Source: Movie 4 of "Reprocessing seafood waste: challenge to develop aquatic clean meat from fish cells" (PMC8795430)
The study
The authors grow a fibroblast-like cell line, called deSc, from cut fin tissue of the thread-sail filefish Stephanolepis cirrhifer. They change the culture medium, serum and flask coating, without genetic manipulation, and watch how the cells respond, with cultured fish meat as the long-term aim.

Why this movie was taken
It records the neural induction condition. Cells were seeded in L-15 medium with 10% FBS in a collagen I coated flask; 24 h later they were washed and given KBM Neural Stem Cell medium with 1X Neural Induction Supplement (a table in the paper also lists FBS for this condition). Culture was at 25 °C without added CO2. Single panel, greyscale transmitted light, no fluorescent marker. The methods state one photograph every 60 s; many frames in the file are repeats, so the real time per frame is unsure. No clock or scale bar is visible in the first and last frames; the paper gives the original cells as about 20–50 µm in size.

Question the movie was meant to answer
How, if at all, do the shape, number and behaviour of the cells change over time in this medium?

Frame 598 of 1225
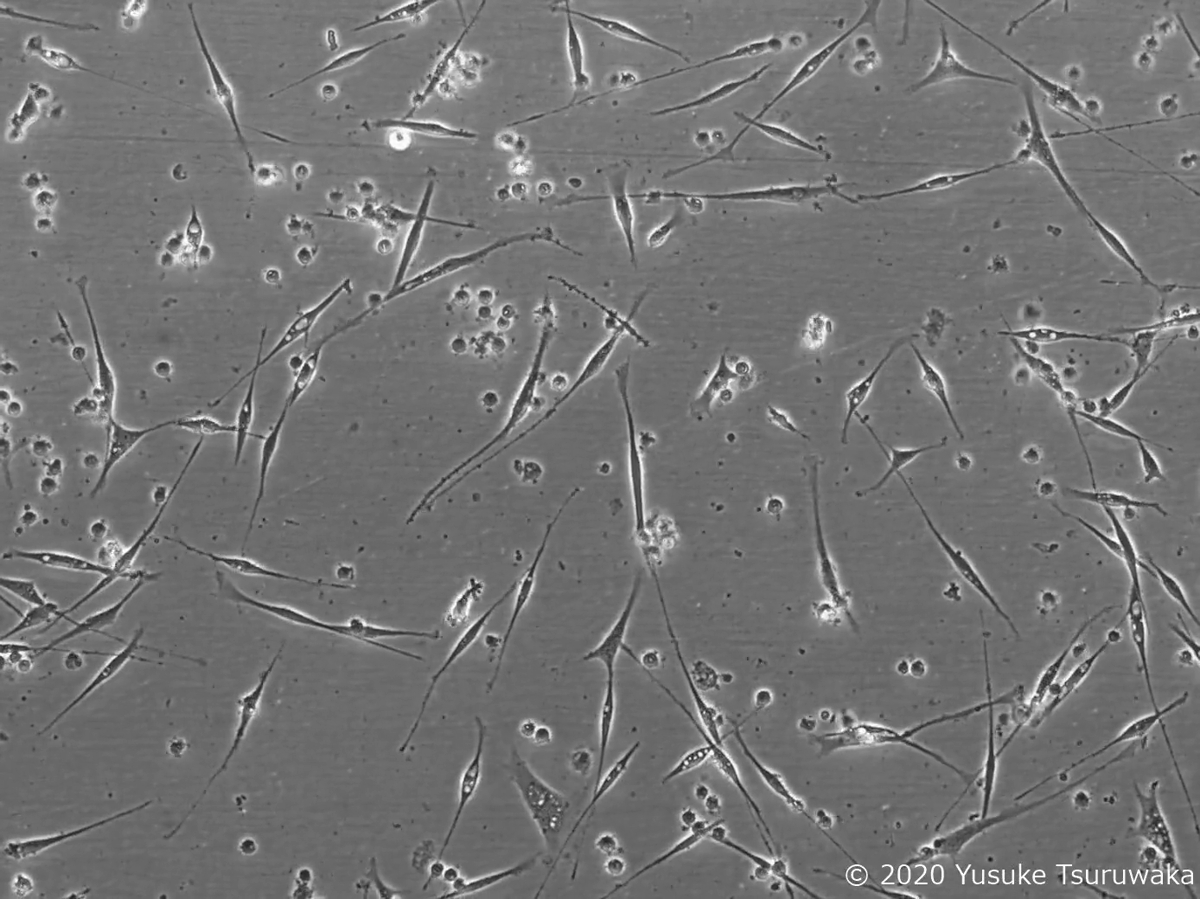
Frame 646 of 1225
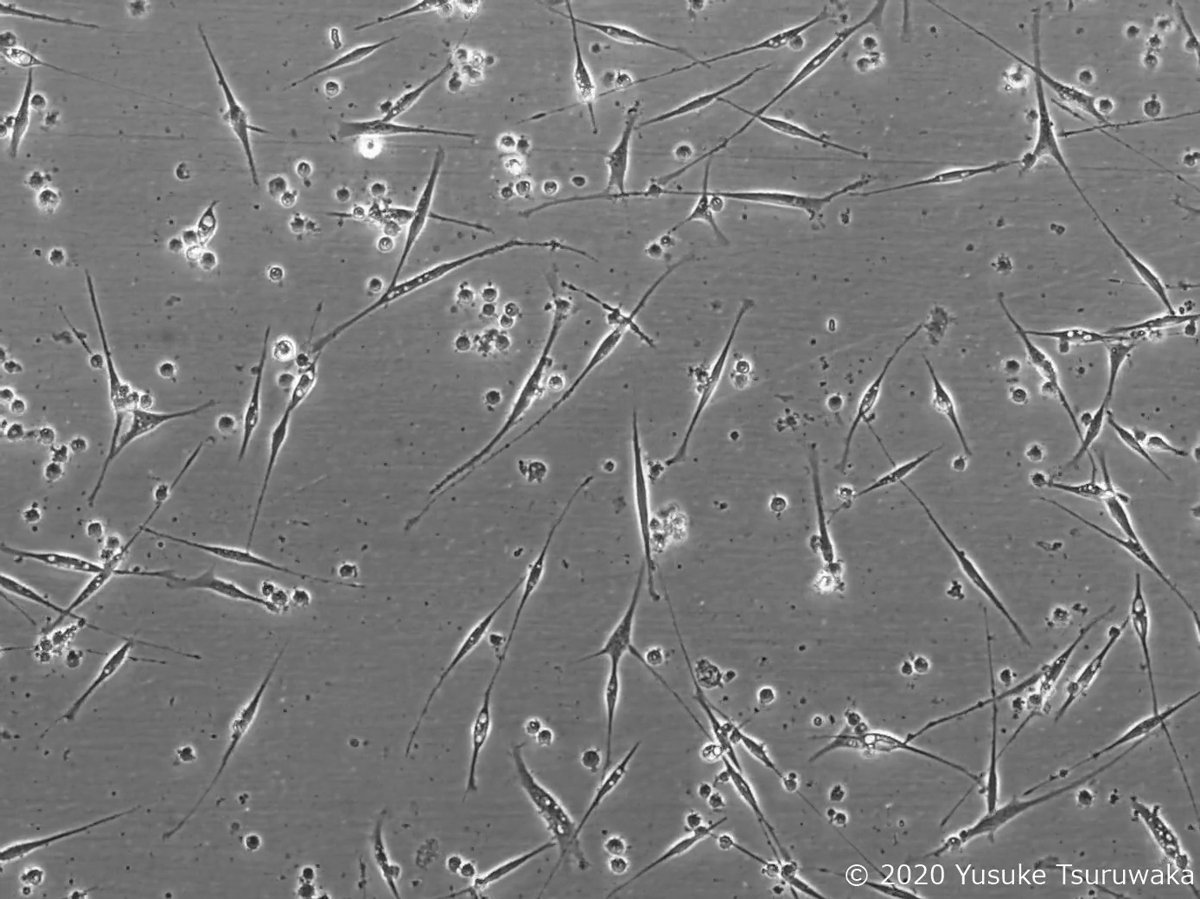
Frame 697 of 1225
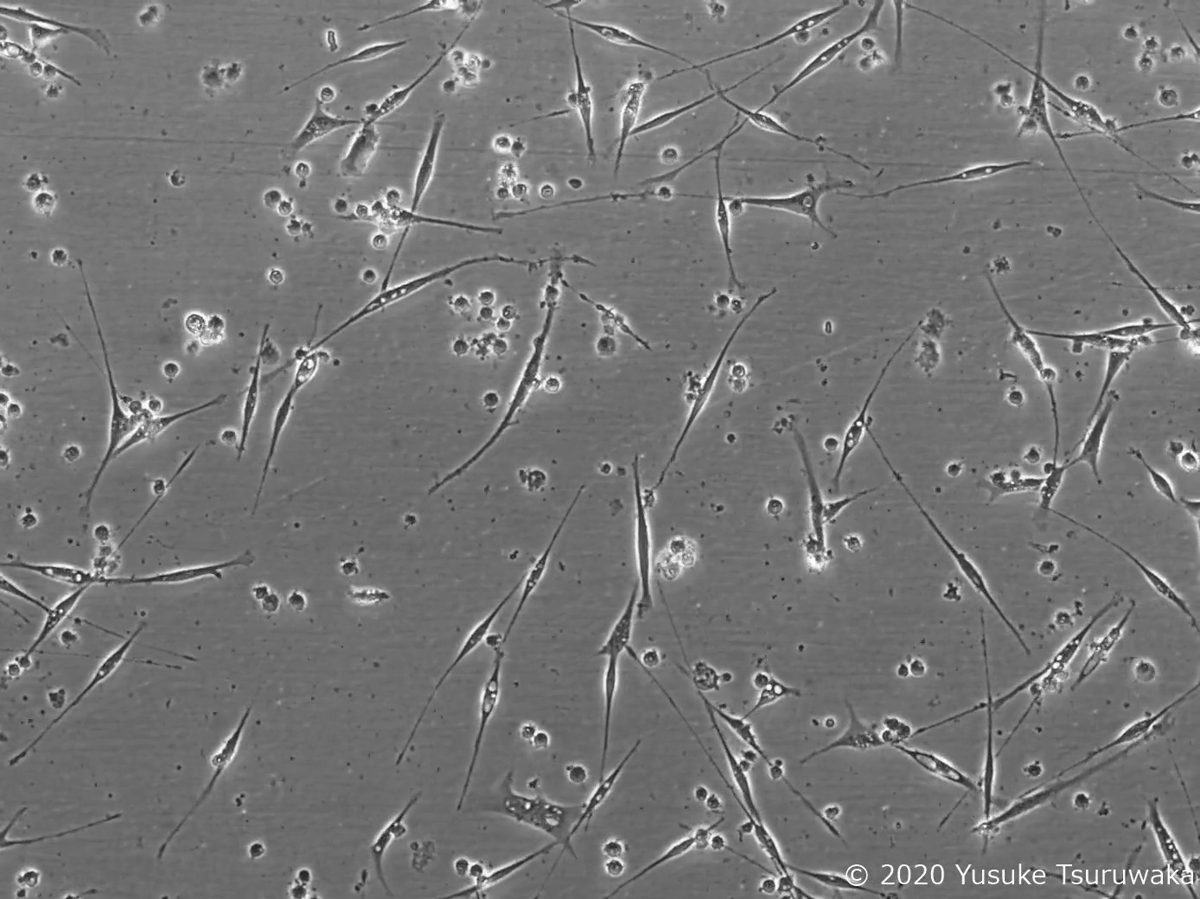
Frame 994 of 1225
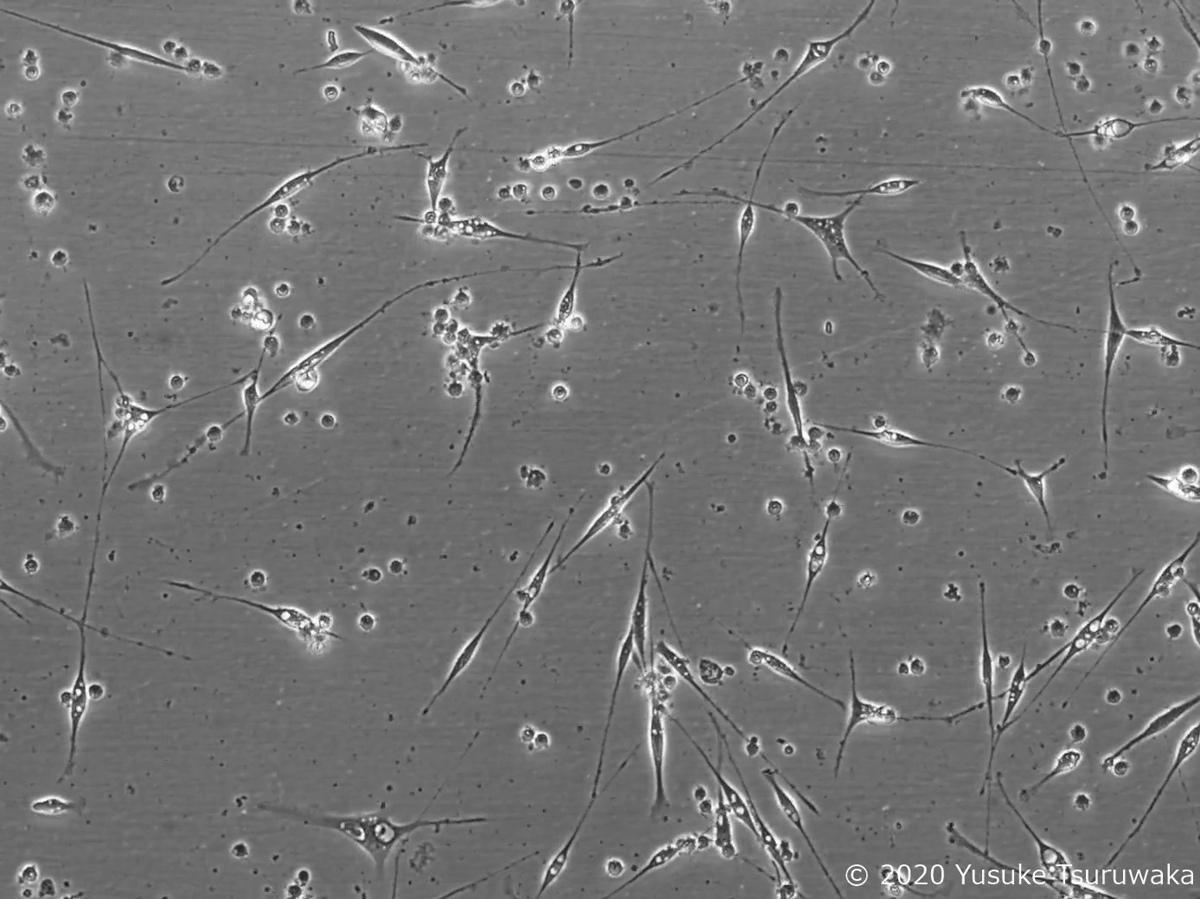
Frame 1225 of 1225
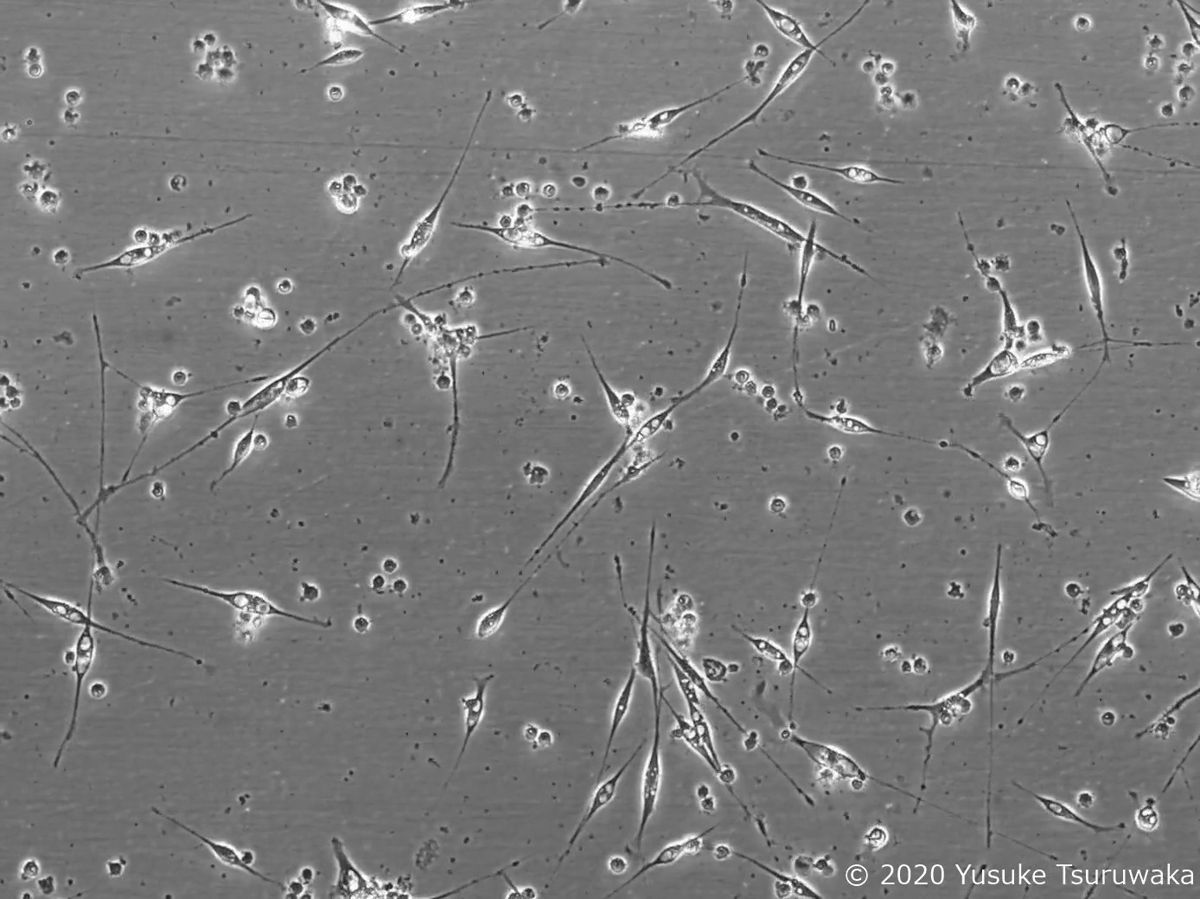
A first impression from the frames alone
A living cell appears to take dead-cell globules from another cell's arm tip and carry them off. Seen: in 875-945 a group of globules sits at the end of the Y-shaped cell's right arm, and the small cell's lower end touches it. By 980-994 globules lie around the small cell's lower end and the Y's arm is nearly bare. The small cell then contracts into a star (1015-1085), repolarises (1120-1155) and reaches a central spindle (1190-1225) with globules still on it. The notes record the carried globules but not where they came from. Inference: remnants stick more strongly to the second cell, or are actively gripped, so they can pass between living cells. Established: fibroblasts can engulf apoptotic cells, but surface sticking would look the same here.

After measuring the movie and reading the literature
Living fish cells pick up neighbours' dead-cell remnants
In a dish of fish fin cells where many die, two crawling cells each came away carrying dead-cell balls that had been attached to another living cell, without visibly swallowing them.

The tests that would show how the remnants are held (membrane label, pH-sensitive dye, annexin V masking, force) cannot be run on this unlabelled movie. What follows is about where the remnants go, not why.

The reader asked whether one living cell took dead-cell globules from another's arm. At full resolution it did. Around frames 670-682 a spindle suddenly collapses into a round body (G1) beside a beaded, degenerating strand; beads of the strand round up into a second bright body (G2). At 805-841 the arm of the Y-shaped cell reaches this group, and G1 shifts about 25 px towards it while a landmark moves 2 px. The strand snaps at the same time, so this move alone does not prove pulling. The small vacuolated cell's tip arrives at about 889-901, too late to have shed the globules.

Both cells are then attached. From 937 to 994 the Y arm thins and retracts; the group first moves with it, then the arm ends bare. A granular clump farther back stays on the Y, so the hand-over is partial. At 997-1003 the small cell drops its upper process, rounds up and takes the globules down with it. It repolarises and migrates: G1 and G2 move 68 and 83 px between 1105 and 1225, while a lone globule nearby stays within about 3 px. Both remain separate bodies to the end; I see no engulfment.

There is a second case. A horizontal cell and its roughly five globules move right together; at 1006-1048 a vertical cell crosses and leaves with one, and its distance from a kept globule grows from 32 to 121 px. Of three candidate contacts followed, two gave a hand-over; the third did not. All contacts were not counted. Limited crops of two other movies show globules riding on cells but no clear hand-over.

The best explanation is adhesion, an inference at about 0.7: remnants go with whichever cell keeps hold. In event 1 the Y may simply have let go. Receptor tethering is not excluded. So 'they can pass between living cells' is supported for these cells, while 'stick more strongly' and 'actively gripped' are untested.

I found no mention in the source text read; Fig. 2d shows clustered round bodies on thin cells, and Fig. 3 suggests some are nucleated. Exchange, splitting and lateral passing of dying cells are known between zebrafish retinal glia, and cultured astrocytes collect corpses. This is a new case of a known kind.

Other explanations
1. Active gripping or receptor-mediated tethering that outcompetes the first cell. For: such tethering is known for non-professional phagocytes (abstracts), and the small cell's tip stays on the group. Against: the Y arm was already thinning, and force and receptors are not measured. About 0.2; not excluded.
2. In event 1 the remnants were picked up from the dish, and the Y only touched them. For: the group existed before the Y's contact and recoil could explain the first 25 px. Against: it moves with the retracting arm at about 937-967. Event 2, where the first cell's globules moved together before and the rest stayed with it after, does not have this weakness. About 0.2 for event 1, about 0.05 for event 2.
3. Globules shed by the small cell. Against: present before it arrives. Under 0.02.
4. Originals stayed or drifted away and others were substituted. Against: near-continuous tracks, with re-seeding over short gaps confirmed by eye. About 0.03 for event 1, about 0.05 for event 2.
5. Stage drift or flow. Against: landmarks move 2-3 px over the intervals used. Under 0.01.
6. Engulfment by the second cell. Against: G1 and G2 remain separate outside the body to the end. About 0.05; three dimensions are not resolved.
Rivals 1 and 2 concern different questions and are not exclusive.

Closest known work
NEAREST OPENED: PMC10820749 (passages). In zebrafish retina, dying cells held by Müller glia are exchanged to microglia, and Müller glia split cargo, wrestle for targets and pass cargo to neighbours. SAME: a dying-cell body held by one living cell is taken by another, also between like cells. DIFFERS: in vivo, glia, labelled, usually ending in engulfment. LEFT AS NEW: only the cell type and setting (cultured fish fin fibroblast-like cells) and that the cargo stays outside over the frames seen.
PMC3312890 (opened, passages): cultured astrocytes gather corpses; a neuron that adheres to and pulls a corpse dies and both corpses are collected by an astrocyte. SAME: collection and movement of corpses in a dish. DIFFERS: the first holder dies, astrocytes engulf.
PMC3728300 (not opened; abstract): CD14 tethers apoptotic cells to non-myeloid cells.
PMC5712531 (not opened; abstract): fibroblasts and other non-professional phagocytes clear apoptotic cells.
PMC10276914 (not opened; abstract): astrocytes engulf dead neurons and spread tau to nearby cells.

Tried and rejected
- First automatic tracking failed across 997-1003: G1 jumped onto the cell, G2 onto a fixed speck. Re-seeded by eye. The G2 track before about 817 follows a strand bead and is not used.
- Third candidate hand-over at left (frames 700-1000): a cluster at a spindle tip is left behind, no transfer.
- Clump at 1090-1180: a spindle drags two globules off the dish, and a later cell with its own cluster covers the rest; pick-up, not cell-to-cell.
- Movies 1 and 3 crops: carriage, no readable hand-over.
- No physical units: frame time and scale are unsure.
- Not done: a count of all contacts with and without transfer; reading the later Methods.

